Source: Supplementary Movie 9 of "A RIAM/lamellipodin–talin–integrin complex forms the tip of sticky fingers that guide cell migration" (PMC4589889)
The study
The authors use bimolecular fluorescence complementation (BiFC) in living cultured cells to image complexes of an adaptor protein (RIAM or its relative lamellipodin, Lpd), talin and integrins, and ask where they form and what they do in cell migration.

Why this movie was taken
Earlier imaging used RIAM; this movie uses Lpd with integrin α5β1. Human U2-OS cells express VN-Lpd (one half of Venus on Lpd), integrin α5-VCβ1 (the other half on the α5 cytoplasmic tail) and mCherry-LifeAct, and were plated on fibronectin for 2 h. Green is BiFC: Venus fluoresces only where its two halves come together, so it does not show all Lpd or all integrin. Red is LifeAct (filamentous actin). Live TIRF microscopy, so only structures close to the coverslip are seen. Left: whole-cell overlay with a boxed region. Right: the box magnified, as LifeAct (grey), BiFC (grey) and overlay. 12 frames; no clock is printed; the methods give 5 s intervals for TIRF imaging. Scale bar 5 µm (left panel).

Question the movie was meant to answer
Does a BiFC signal form between Lpd and integrin α5β1, and if so, where in the cell is it and how does it relate to actin over time?

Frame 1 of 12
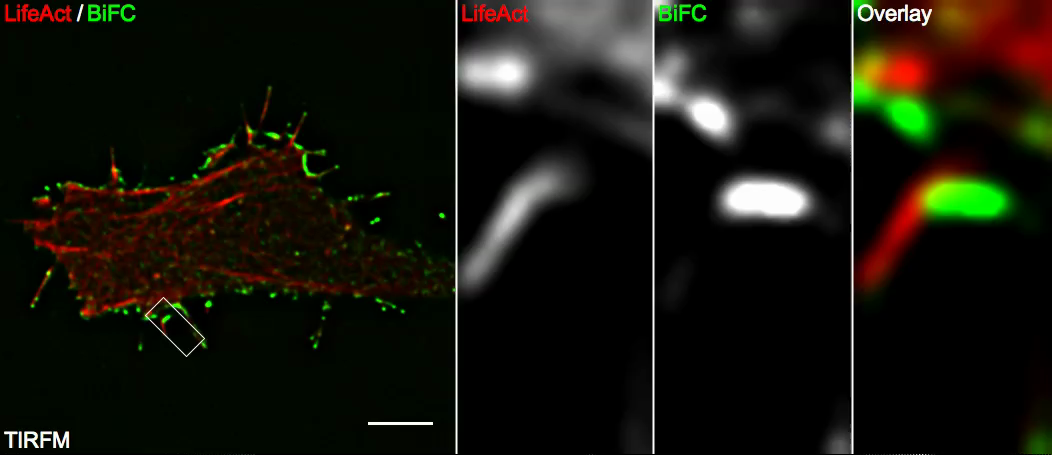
This U2-OS cell is gripping fibronectin through integrin α5β1, whose short cytoplasmic tails must bind talin to hold the receptor active and couple it to actin. Lamellipodin, like its relative RIAM, can bind talin and, from other work, also Ena/VASP proteins, which promote actin filament elongation. It could therefore carry primed integrins out with growing protrusions. The BiFC signal reports where Lpd and the α5 tail come close enough for the Venus halves to join, perhaps bridged by talin. Because Venus complementation is essentially irreversible and the fluorophore takes minutes to mature, the movie will follow where existing complexes go better than when they form or separate.

Complexes are already abundant, and the brightest are peripheral: BiFC lines the cell margin in spots and short arcs and marks thin protrusions, some at or near their ends. Dimmer puncta dot the cell body, while the LifeAct-rich stress fibres crossing it carry little. Actin and complex are thus neighbours rather than fully overlapping. In the box, an actin bundle projects beyond the cell margin, and an intense elongated BiFC patch joins its cell-proximal end, overlapping only there. This is probably a filopodium or a small piece of protruding edge; one frame cannot show whether it is growing, retracting or swinging sideways. A second, longer protrusion with BiFC at its tip crosses the far corner of the box.

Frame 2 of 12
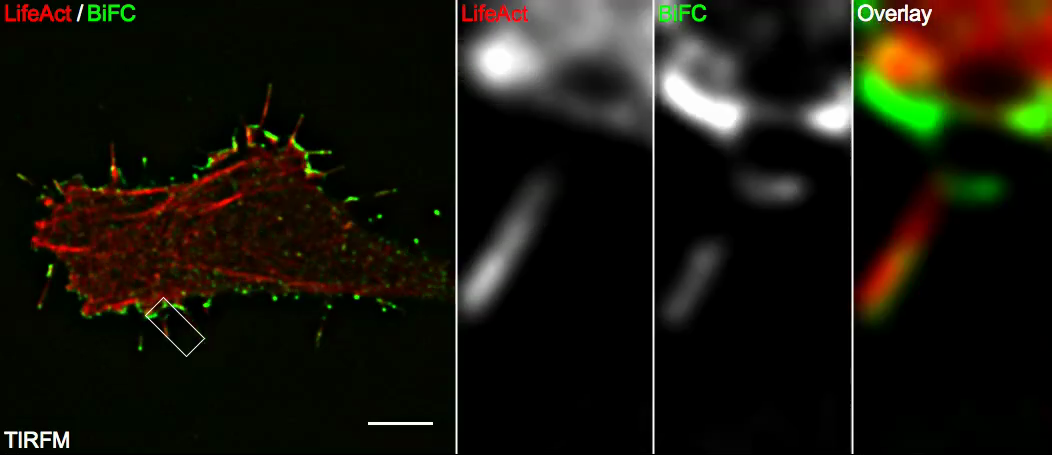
Lpd–α5β1 complexes are being redistributed quickly around this protrusion while its actin shifts outward. The intense BiFC patch at the cell-proximal end of the bundle has dimmed sharply, and a weaker streak, barely detectable before, now lies along the distal part of the bundle, where it overlaps LifeAct. The bundle's outer end sits roughly a quarter of a micrometre farther out, consistent with modest extension, although a tilt toward the coverslip could look the same. The longer protrusion crossing the far corner of the box does the opposite, losing its tip BiFC and most of its visible actin within the same interval, by retraction or by lifting away.

At the adjacent margin, BiFC has strengthened into a longer arc and a second patch, joined by a faint line along the outer side of the actin edge. Bleaching alone cannot explain loss in one place and gain in another. At about 5 s between images, new Venus maturation is also too slow, so existing complexes probably moved along the membrane or into and out of the thin TIRF zone. Direct transfer from the fading patch to the bundle is possible but was not tracked.

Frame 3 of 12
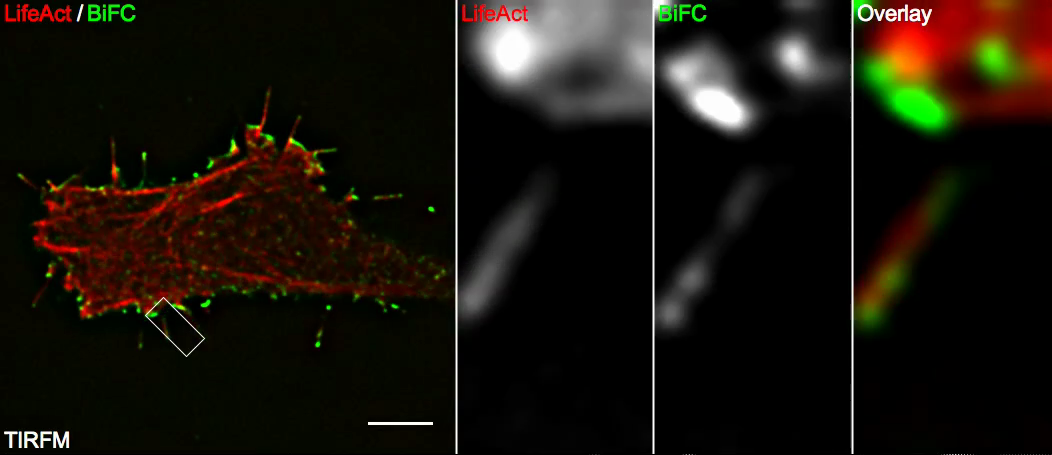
Lpd–α5β1 complexes now occupy almost the whole visible shaft of the protrusion. BiFC runs from its cell-proximal end to its tip, beading into two spots distally, while the patch that lay beside the base is nearly gone. That patch may have swung into line as the membrane shifted, or its complexes may have spread along the shaft; both remain guesses. The LifeAct bundle is somewhat dimmer and its tip barely moves, so complexes redistribute without clear elongation. The beads could be small integrin clusters touching fibronectin, although uneven membrane height would look similar in TIRF.

At the margin, the BiFC arc condenses into a compact patch just outside the bright actin focus. The second patch disappears from the edge, and one appears about 0.6 µm inward, leaving the actin rim there nearly bare. If it is the same patch, it moved several times faster than typical actin retrograde flow, so membrane folding, vesicle movement or a different cluster is equally plausible.

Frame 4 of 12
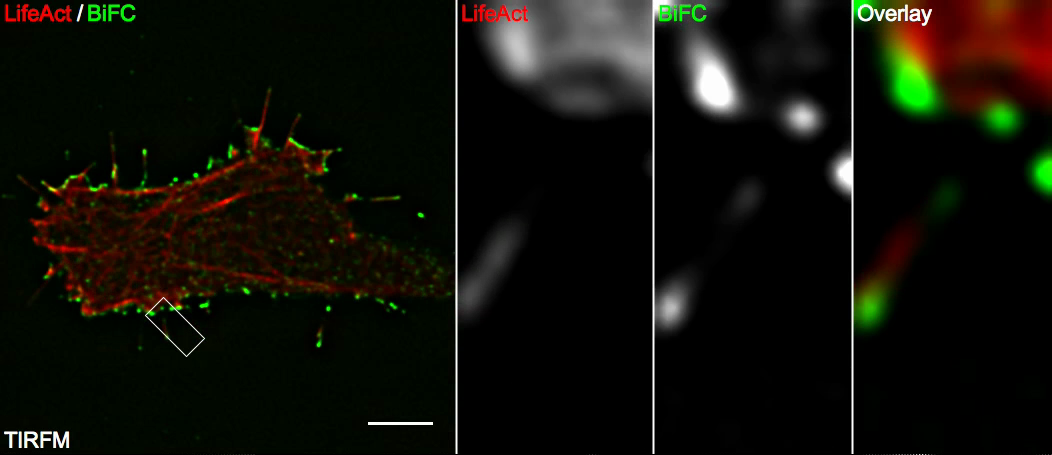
Lpd–α5β1 complexes have concentrated at the two ends of this protrusion. The two distal BiFC beads give way to one brighter spot at the tip, a faint spot stays near the cell, and the middle between them, still marked by LifeAct, is almost cleared. The beads may have merged by sliding along the membrane, or Lpd may have been carried outward by myosin-X, which in other work transports it to filopodium tips (PMC10022686); neither was tracked. The tip has not advanced, so enrichment there is not matched by visible growth. LifeAct dims by about a third across the whole cell in this image, so the bundle's fading is not evidence that its filaments are disassembling.

The cell edge gives ground beside the former actin focus, drawing back roughly 0.2 to over 0.5 µm. The main BiFC patch moves inward with it and turns to point along the receding edge, so complexes stay with the membrane as it withdraws or lifts. Farther along, the patch that lay inward is nearly gone and a compact spot sits just outside the actin rim. This return to the edge weakens the retrograde-flow reading and favours a flickering, mobile membrane. Another bright spot appears beyond the margin with almost no LifeAct, possibly part of a neighbouring protrusion.

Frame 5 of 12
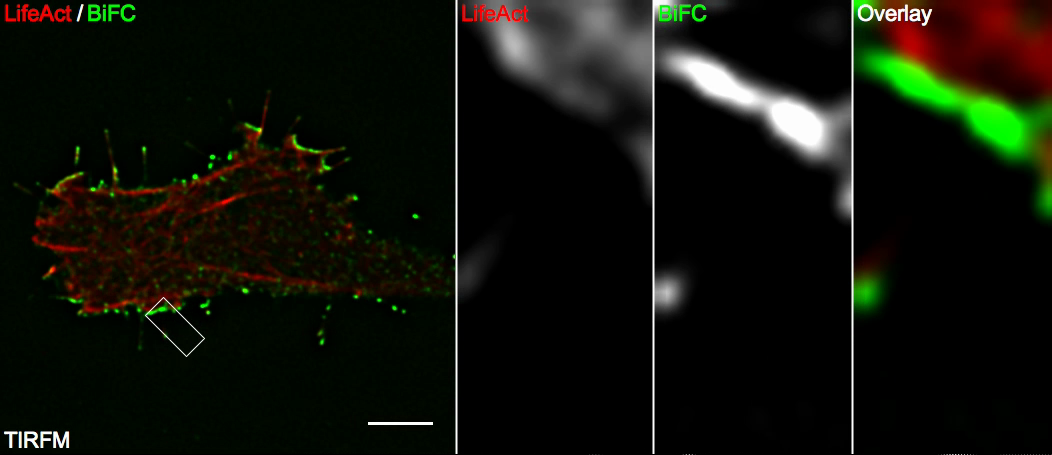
Lpd–α5β1 complexes now line the cell edge as a nearly continuous band, while the protrusion keeps them only at its tip. At the margin, the BiFC patch that pointed outward has stretched along the edge and almost joins a larger, much brighter neighbour, with the actin rim lying flush behind both. Complexes probably spread along the membrane or settled into the TIRF zone as the edge flattened. The edge shows no clear advance along most of its length, so this is reorganisation rather than proven protrusion.

The protrusion's cell-proximal BiFC spot is gone, while its tip spot keeps nearly the same brightness and sits about 0.15 µm closer to the cell, hinting at slight retraction. Complexes are therefore retained at the tip for at least this interval, perhaps by contact with fibronectin or by tip-bound partners. The LifeAct bundle looks fainter, but LifeAct dims across the whole cell again, so the tip complexes cannot be said to have outlasted the shaft's filaments.

The bright spot beyond the margin is replaced by a fainter one alongside a LifeAct streak, supporting a neighbouring protrusion there.

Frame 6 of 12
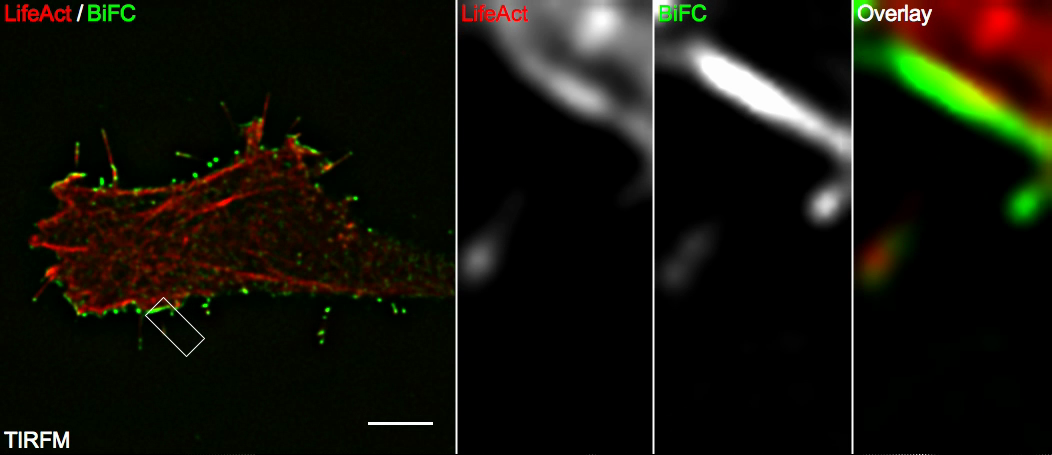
The cell edge now carries Lpd–α5β1 complexes and actin as closely paired layers. The two BiFC patches have become one tapered streak, as the LifeAct rim behind it brightens into a thin arc overlapping its inner side. LifeAct recovers about one and a half times across the whole cell, but this rim gains nearly threefold, so local assembly or settling of the edge into the TIRF zone contributes. Complexes probably spread along the membrane at the same time. The edge does not clearly advance, so pairing does not yet mean protrusion.

The outlying protrusion shows the reverse: its BiFC tip spot fades to a weak streak while LifeAct there rises more than in the rest of the cell. Loss of the signal at the tip suggests that its complexes dispersed or that the tip lifted out of view; the visible end changes too little to prove retraction. Returning LifeAct shows that shaft filaments had persisted or come back into view, so actin and complexes in one protrusion can change in opposite directions.

Beside the margin, the neighbouring BiFC spot is brighter and joined to the edge band by a faint stalk with little LifeAct, as expected for complexes at a short protrusion's tip.

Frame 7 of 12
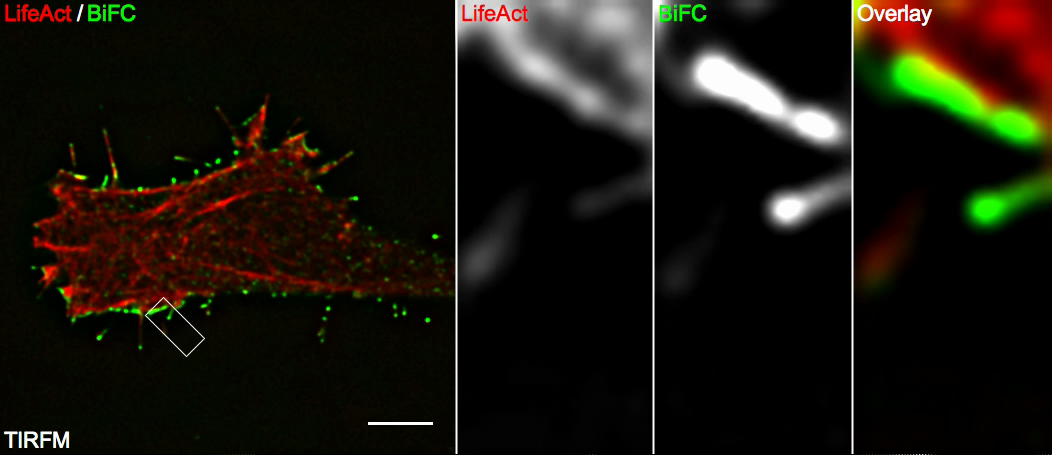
The neighbouring protrusion now looks like a short filopodium with Lpd–α5β1 complexes concentrated at its tip. Its BiFC spot brightens and shifts about 0.35–0.4 µm away from the cell edge, and a weaker BiFC stalk trails behind it. LifeAct, barely visible there before, now traces the stalk almost to the tip, as expected if actin polymerisation is pushing a tip complex outward. About 4 µm/min is plausible for a filopodium, but the stalk's angle has changed and its base is outside the box, so sideways swinging could contribute.

At the margin, the tapered BiFC streak resolves into a long patch and a compact one, joined by a dimmer neck, along an actin rim that does not advance. Complexes probably regrouped in the membrane, perhaps around integrin contacts, though uneven membrane height could also pattern them.

The outlying protrusion nearly loses its BiFC and keeps a dim, elongated LifeAct streak, so visible actin need not carry many complexes.

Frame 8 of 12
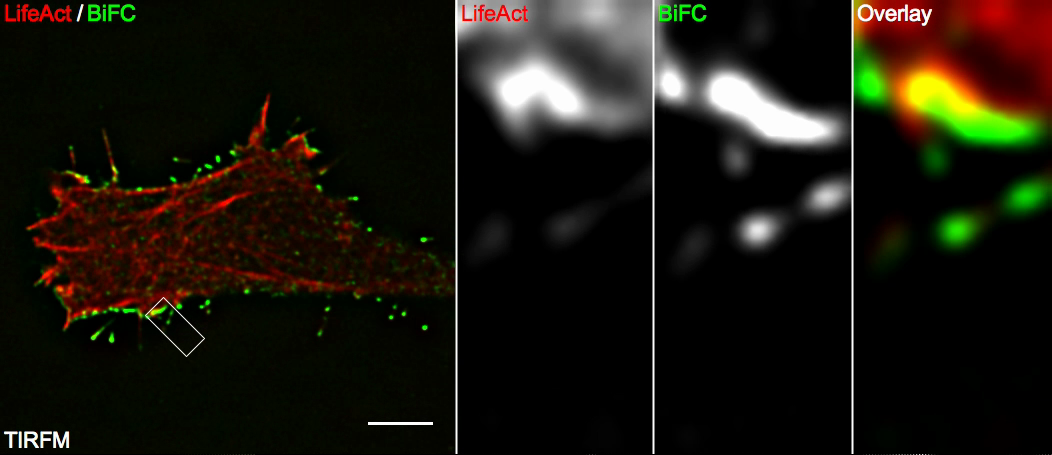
The cell edge is pushing out locally, as actin catches up with the layer of Lpd–α5β1 complexes in front of it. LifeAct brightens sharply into a curved focus with a short outward spur, and the actin margin there moves roughly 0.3–0.6 µm outward within one interval, while farther along it barely moves. The BiFC streak, formed as the two patches rejoin, shifts only about 0.1–0.2 µm, so the focus now overlaps one end of it and the spur reaches past it. Rapid local assembly probably drives this, because the rest of the cell does not brighten, although a bundle settling toward the coverslip could contribute. A faint BiFC spot just beyond the spur may mark a nascent protrusion.

The neighbouring filopodium goes on extending with complexes at its front. Its BiFC tip moves another 0.35 µm or so outward and LifeAct reaches out with it, at nearly the previous rate, which strengthens polymerisation-driven growth over sideways swinging. The tip spot dims and the stalk signal gathers into a second bead nearer the cell. Those complexes may have been left behind at a fibronectin contact as the tip advanced, or the shaft may undulate in the TIRF zone.

The outlying protrusion's weak remnants lie closer to the cell, consistent with retraction.

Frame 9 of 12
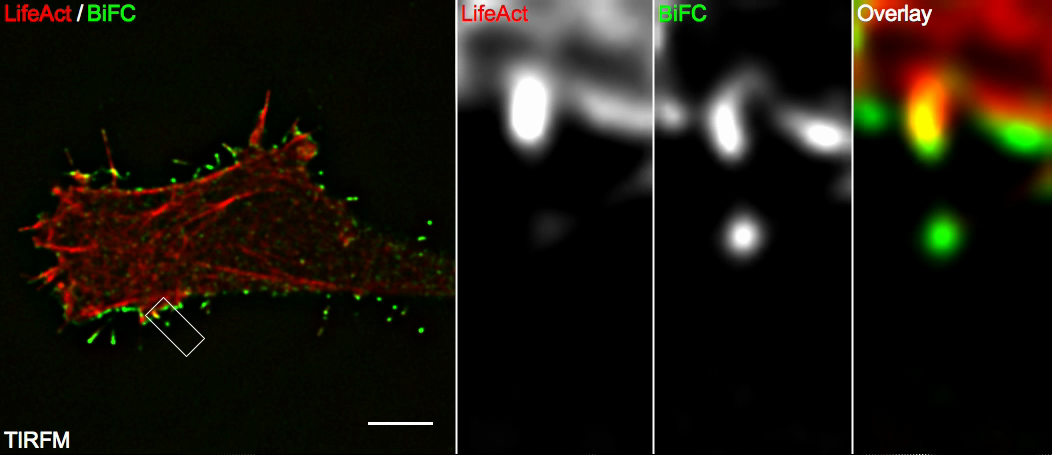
The cell edge is building a new protrusion at the actin focus, with Lpd–α5β1 complexes at its front. LifeAct has reorganised from a curved focus with a spur into a thick rod pointing outward, its end about 0.1 µm beyond the spur. The nearby BiFC has swung from along the edge to along the rod, capping its tip. The marginal streak has split, leaving its other half on the rim beside a BiFC-poor gap. Actin bundling probably pushed or carried membrane complexes outward, though tilting of an existing bundle into the TIRF zone could contribute. This supports the nascent protrusion suggested earlier; the faint spot ahead of the spur is gone, perhaps absorbed into the cap.

The neighbouring filopodium loses the middle of its visible shaft and its inner bead, keeping a short stub at its root and a trace of LifeAct under the tip. Its tip complex brightens and moves only about 0.15 µm, still roughly along its former path, so extension has slowed to about half its previous rate or less. The tip may remain attached to fibronectin as its shaft lifts out of view, and the inner bead's loss weakens the idea of a stable contact there. The tip now lies almost directly ahead of the new rod, separated from it by a gap without visible actin.

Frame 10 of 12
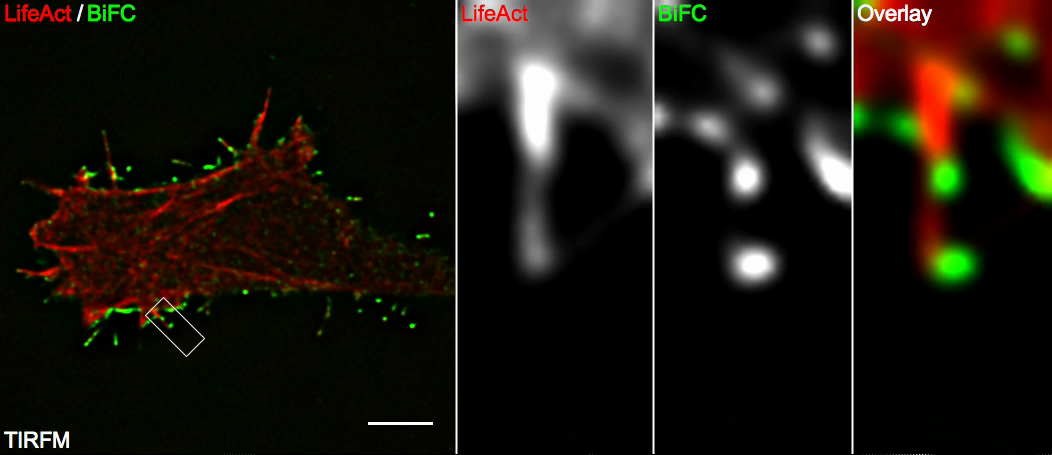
Two actin structures now converge on one Lpd–α5β1 tip complex. A thin LifeAct shaft runs from the dense rod to the outer BiFC spot, while a much fainter strand still links that spot to the root of the neighbouring filopodium, so the complex sits at the point of a V. The new protrusion probably met the neighbour's tip and joined it; in other cells, filopodial bundles merge tip-first, like a zipper (PMC7296148). The shaft gains over 1 µm of visible length in one interval, too fast to be confidently read as polymerisation from the rod alone; existing filaments probably dropped or swung into the TIRF zone, perhaps from the tip side too.

The outer complex moves about 0.3 µm and changes course, leaving the line of its old stalk and heading out along the direction of the new shaft. It lies beside the shaft's end, on the side of the old strand, as the V predicts. The cap that overlapped the rod becomes a compact spot about 0.5 µm farther out, just past the dense actin, suggesting outward transport or membrane redistribution.

At the adjacent margin, the BiFC patch and actin rim turn outward together around the old filopodium's root, consistent with local advance, while weak spots appear behind the edge.

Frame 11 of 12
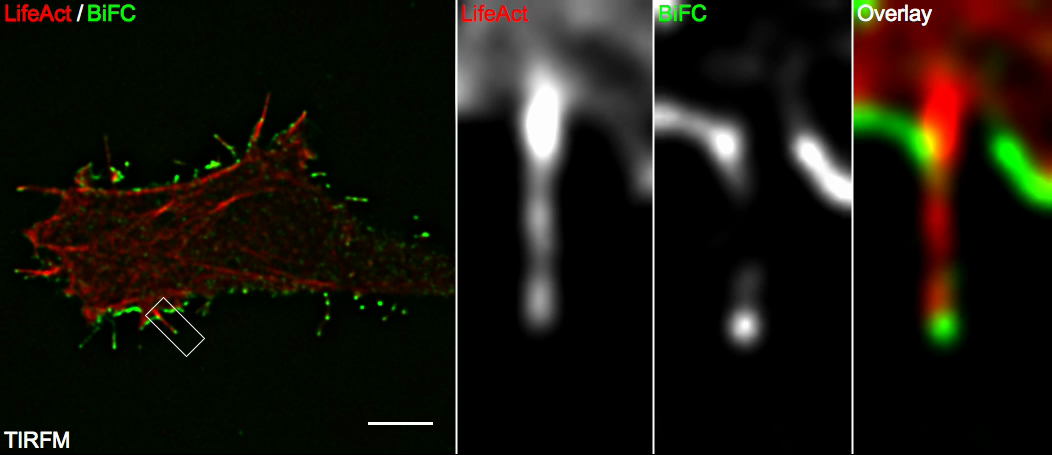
The filopodium is lengthening again as one continuous structure, with Lpd–α5β1 complexes capping its actin. The BiFC tip spot moves about 0.6 µm outward, and the LifeAct shaft advances roughly 0.5 µm with it, now unbroken from the dense root to the tip. At about 7 µm/min this is faster than before, yet plausible for polymerisation at the tip, perhaps aided by Lpd-bound Ena/VASP, although shaft straightening could add to it. The faint strand to the neighbouring filopodium's root has disappeared and the spot now sits over the end of the new shaft. The tip complex has therefore apparently been taken over by this shaft, by bundle merging or by loss of the old stalk, although the exchange itself was not resolved at 5 s.

The mid-shaft complex vanishes, leaving that actin nearly bare, while BiFC brightens beside the root with a short tail along the shaft. Those complexes may have slipped back to the margin or left the TIRF zone, so I would no longer read the spot as steady outward transport. A faint trail behind the tip could be complexes lagging the advance.

Along the adjacent margin, separate spots join into a band reaching the root, again suggesting complexes spread readily along the edge membrane.

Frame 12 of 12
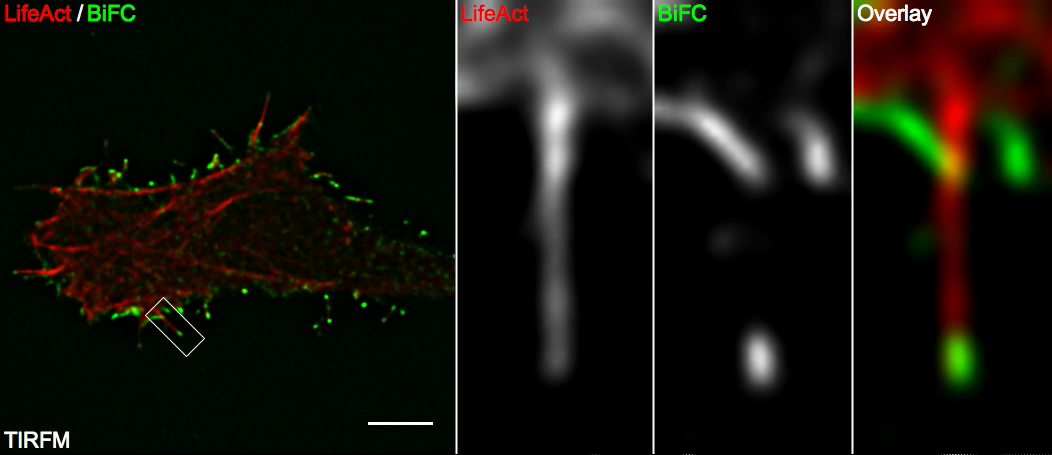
The filopodium continues to lengthen with Lpd–α5β1 complexes at its tip, as expected if actin assembly pushes them outward. The BiFC spot moves about 0.35 µm farther out, near 4 µm/min and slower than in the last interval, while visible LifeAct gains roughly 0.5 µm and now runs through the spot instead of ending near its centre. The faint trail has gone, perhaps because lagging complexes caught up. The dense actin root looks thinner and dimmer and the shaft more even, but LifeAct falls across the whole cell in this image, so redistribution of filaments along the bundle is only a possibility.

At the margin, the BiFC streak slants outward to meet the shaft, but the band on its other side shrinks to a compact patch as the outward bulge of actin behind it largely disappears, consistent with local retraction or lifting.

Overall, the movie shows Lpd–α5β1 BiFC at the edge and filopodial tip, moving with growing actin, and a tip complex that stays bright as its visible actin link passes from one root to another. It cannot show whether these complexes drive growth, and irreversible Venus pairing may prolong their association.

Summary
In this U2-OS cell on fibronectin, Lpd–α5β1 complexes, probably bridged by talin, occupy a mobile membrane edge that actin continually reshapes. At 0 s, BiFC already lines the margin and marks thin protrusions; dimmer puncta dot the cell body and stress fibres carry little. From 5 to 15 s, complexes in the boxed outlying protrusion redistribute from its base along its shaft, then concentrate mainly at its tip; by 30 s that protrusion is weak. Part of the edge draws back from about 10 to 25 s, with complexes staying on it, and from 15 to 30 s marginal spots join into a streak beside the actin rim. At 35 s an actin focus advances that edge by up to about half a micrometre, becoming a dense rod at 40 s. Meanwhile a tip complex on a neighbouring filopodium moves about 0.9 µm along its own stalk from 25 to 40 s, slowing at the end. At 45 s the rod's shaft and the old stalk converge on it. It changes course and moves a further 1.2 µm or so along the new shaft by 55 s, at about 4–7 µm/min. Actin polymerisation probably drives the extension, although bundle merging, tilting or swinging contributes to some jumps. Times assume 5 s per frame. LifeAct brightness rises and falls across the whole image, so dimming or brightening of one bundle counts only where it exceeds that of the rest of the cell.

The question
The movie answers location and actin relationship well, but formation only partly. BiFC is present from frame 1, so assembly itself is not seen, and no non-binding control is shown. Signal concentrates at the cell edge and protrusion tips, beside or just ahead of actin, with only partial overlap (frames 1, 4, 7, 9, 12). Frames 6–9 show a tip complex moving out on one filopodium; in frame 10 it is joined to two roots, and in frames 11–12 it caps the single shaft that keeps growing. Frame 9 shows the complex with almost no visible shaft, so TIRF does not capture the pairing continuously. Whether complexes drive protrusion is untested, and irreversible Venus pairing may prolong association.

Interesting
First, tip complexes sit on mostly BiFC-poor shafts (frames 4, 12), so the tip may retain or recruit them selectively. I am confident of the pattern, not the cause. In other work myosin-X carries lamellipodin to filopodium tips (PMC10022686), whereas it is needed to activate integrins there but not to transport them (PMC8456781). Ligand contact may not be necessary: in a companion movie, RIAM and an integrin αIIbβ3 made to block ligand engagement still give BiFC at protrusion tips. Myosin-X depletion and a ligand-binding mutant of α5 paired with Lpd would test both ideas.

Second, a tip complex appears to pass from one filopodium to another (frames 9–11), which suggests that merging bundles could inherit a ready-made tip. The V of two strands in frame 10 is faint but clear; true fusion is less certain, because one shaft may simply have lifted away as the other settled. Faster imaging with a membrane marker, and photoconverting the tip complex, would distinguish these.

Third, several actin-rich spikes at the cell's blunt end carry little BiFC along them (frames 7, 9, 12), with at most a small tip signal in some (frames 10–11), while protrusions elsewhere have bright tips. Complexes may mark particular protrusion types or stages, or these spikes may hold other integrins or be contracting. I am moderately sure of the difference. Imaging total Lpd, α5 and a focal-adhesion marker alongside BiFC, then tracking each protrusion's fate, would test it.

